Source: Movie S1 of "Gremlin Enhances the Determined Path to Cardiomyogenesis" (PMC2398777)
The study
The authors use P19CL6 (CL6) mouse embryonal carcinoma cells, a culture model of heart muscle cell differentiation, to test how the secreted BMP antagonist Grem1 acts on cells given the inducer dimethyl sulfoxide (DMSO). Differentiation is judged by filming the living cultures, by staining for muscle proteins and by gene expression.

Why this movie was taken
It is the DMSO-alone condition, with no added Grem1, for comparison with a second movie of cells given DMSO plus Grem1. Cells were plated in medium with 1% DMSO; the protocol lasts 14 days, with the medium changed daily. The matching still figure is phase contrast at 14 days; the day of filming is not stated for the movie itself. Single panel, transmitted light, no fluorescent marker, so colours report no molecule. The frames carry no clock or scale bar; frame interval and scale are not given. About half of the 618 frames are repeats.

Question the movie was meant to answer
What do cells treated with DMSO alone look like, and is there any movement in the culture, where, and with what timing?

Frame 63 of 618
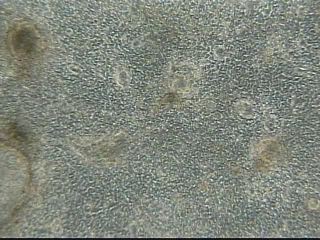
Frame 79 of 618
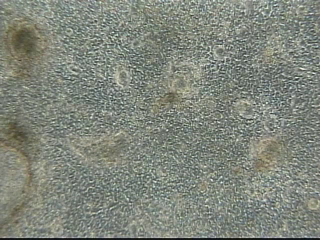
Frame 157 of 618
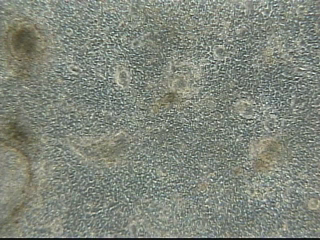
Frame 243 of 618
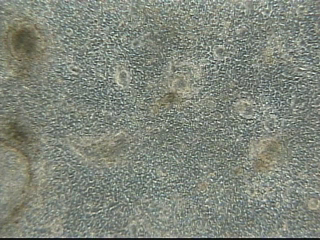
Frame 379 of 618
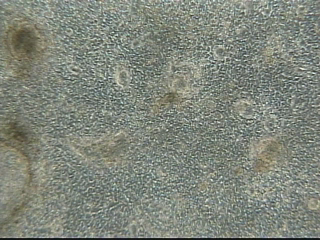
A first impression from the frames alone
The small extra contraction seems to reset the cell's pacemaker. The cell usually beats about every 35 frames. After the beat near 202 and the extra pull near 211, the next beat comes near 245: about 43 frames after the main beat but about 34 after the extra one. An extra pull about ten frames after 245, followed by two normal intervals, also brings the cell near its noted beat at 321. In established cardiac physiology a premature beat that discharges the pacemaker restarts its cycle, whereas a local calcium release without an action potential, or a passive tug, need not. The reset would therefore favour a full electrical event over a purely mechanical one. This rests on few doublets and two-frame timing.

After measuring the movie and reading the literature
An extra twitch restarts a heart cell's timing
In one mouse heart-muscle-like cell, three of three beats that carried a second twitch or a drawn-out contraction were followed by a wait about nine frames longer than usual, so the next beat came one normal cycle after the second event; no other cell in the film confirms this.

The timing pattern is real in one cell, but its cause is untested and no other cell confirms it. The decisive tests, voltage with calcium and extras at different phases, cannot be made from this movie.

The DMSO-only culture holds many small, mostly independent beaters. One, a halo-ringed cell near x=121, y=76, gives 17 clean beats. After the beats at 200.0 and 242.2 a smaller contraction begins at 210.0 and 252.0, before relaxation is complete. The beat at 319.8, which the first reader did not name as a doublet, has a hump. As a separate peak the hump is marginal and its rim pattern matches a full beat poorly. A fixed duration rule, blind to what follows, nevertheless picks exactly these three beats in this cell.

Three of three are followed by the three longest of 16 waits: 41.7-42.3 frames against 30.2-35.8 after ordinary beats, which chance ordering gives once in 560. Counted from the second event, the waits are 32.2-33.2, the ordinary cycle of 32.9. With the third treated as ordinary, the first two still rank highest, at 1 in 120.

The first two extras look generated by the cell: their rim pattern matches a full beat. Neighbours beat near each extra, but none of 14 sites matches all three. Global codec jumps lie elsewhere.

Against a general rule, none of three other long-contraction beats, at three other sites, shows a longer wait. One is a clear doublet in a cell too irregular to decide; one shows no clear delay; one is a counter-example in a weak and possibly mixed signal. The claim therefore stays with this single cell.

The reader inferred a full electrical event. A passive tug is unlikely, but a prolonged action potential or a whole-cell calcium release would also delay the next beat. Counting from half-relaxation fits less well (28.8-29.4 frames against 25.2, SD 2.1), a mild argument against simple prolongation. All events share one phase, so reset and fixed delay cannot be separated. Phase-response work in human stem-cell heart spheroids finds that early stimuli have negligible effect or lengthen the cycle, so lengthening alone does not show a new action potential.

The source paper's five figures plot beating area, expression and staining, not timing, and I found no timing analysis in the passages read. Resetting and afterdepolarisations are known in related cells, and P19CL6 cells have pacemaker-like action potentials. Movie S2 offers no test. This is a small new case of known pacemaker behaviour.

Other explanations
1. One prolonged action potential (with or without an early afterdepolarisation), next beat timed from repolarisation, about 30%, overlapping the best explanation. For: contraction is long in 3 of 3, and the third shows a hump rather than a peak. Against: half-relaxation to next beat is 28.8-29.4 frames in the three against 25.2, SD 2.1, max 28.2 in singles (z 1.7-2.0). They are also the three longest by this measure (1/560), so it under-predicts the delay, but only mildly. Duration does not predict the next wait among single beats (rho -0.35, p 0.25).
2. Whole-cell calcium release that restarts or delays a calcium-dependent pacemaker without a new action potential, about 20%. Untested here and not excluded (inference from coupled-clock physiology); it weakens the reader's claim that reset favours a full electrical event.
3. Passive tug by a neighbour, about 3%. Neighbours do beat at the extras: (82,147) at 210.0; (134,226), (45,167), (49,234) at 250-252; (301,8) at 328.2. But 0 of 14 tabulated sites matches all three, and the neighbours whose offsets were listed also fire at similar offsets after halo beats without an extra.
4. Chance or a slow change of state, about 8%. For: events cluster at frames 200-330. Against: 1/560 and interleaved normal waits.
5. Codec or focus artefact, under 2%. Global jumps lie near frames 149, 299 and 449; same result in three colour channels, a weak check because the codec is shared.

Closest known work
Nearest: PMC12900431 (opened, passages), phase response curves of spontaneously beating human iPSC cardiomyocyte spheroids. Same: timing of a cardiac oscillator after an added event; early stimuli have negligible effect or lengthen the cycle; similar curves cited for chick heart cells and canine Purkinje fibres. Differs: imposed optogenetic stimuli, voltage recorded, spheroids. It shows that lengthening alone does not need a new action potential. What is left as new: a spontaneous event of this kind in one P19CL6-derived cell, seen by motion alone.
PMC3433449 (opened, passages): early and delayed afterdepolarisations during spontaneous beating of iPSC cardiomyocytes with a RyR2 mutation. Same: spontaneous extra events in single cells. Differs: patch clamp, mutant human cells; no next-interval test found in the passages.
PMC7096375 (opened, passages): P19CL6 cells given 1% DMSO have pacemaker-like action potentials. Same line and inducer; no extra beats or reset found in the passages.
PMC3923067, PMC4062511, PMC3984432 (abstract openings only): sinoatrial cycle-length restitution model; sinoatrial beat variability; video analysis of single iPSC cardiomyocytes. Not opened.

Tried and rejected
- Same blind long-contraction rule at all 16 sites: 0 of 3 other flagged beats is followed by a longer wait. (a) (302,43), beat 473.7: a clear near-full doublet with 486.0; next beat 77.9 frames after the first and 65.6 after the second, in a cell whose ordinary waits run 40-78, so uninformative (the rule itself counts the second beat as the next). (b) (267,11), beat 472.2: long but no re-rise, next wait 68.0 against 61.8 SD 16.5, z 0.38, so no clear delay. (c) (289,120), beat 499.3: long with a re-rise of 0.14, next wait 42.5 against 43.2 SD 2.0, z -0.37, a counter-example, though the signal is weak and the patch follows the rhythm of its neighbour at (269,124), so it may mix two cells.
- Shoulder at about 418 in cell (220,50): next wait 54.2 in a cell ranging 38.8-66.8; uninformative.
- Rule that longer contraction gives longer wait: 1 of 16 sites nominally significant (45,167: rho 0.66, p 0.01), not convincing after 16 tests; halo single beats show none.
- Common neighbour tug: 0 of 14 sites matches.
- Movie S2 as replicate: no usable event.

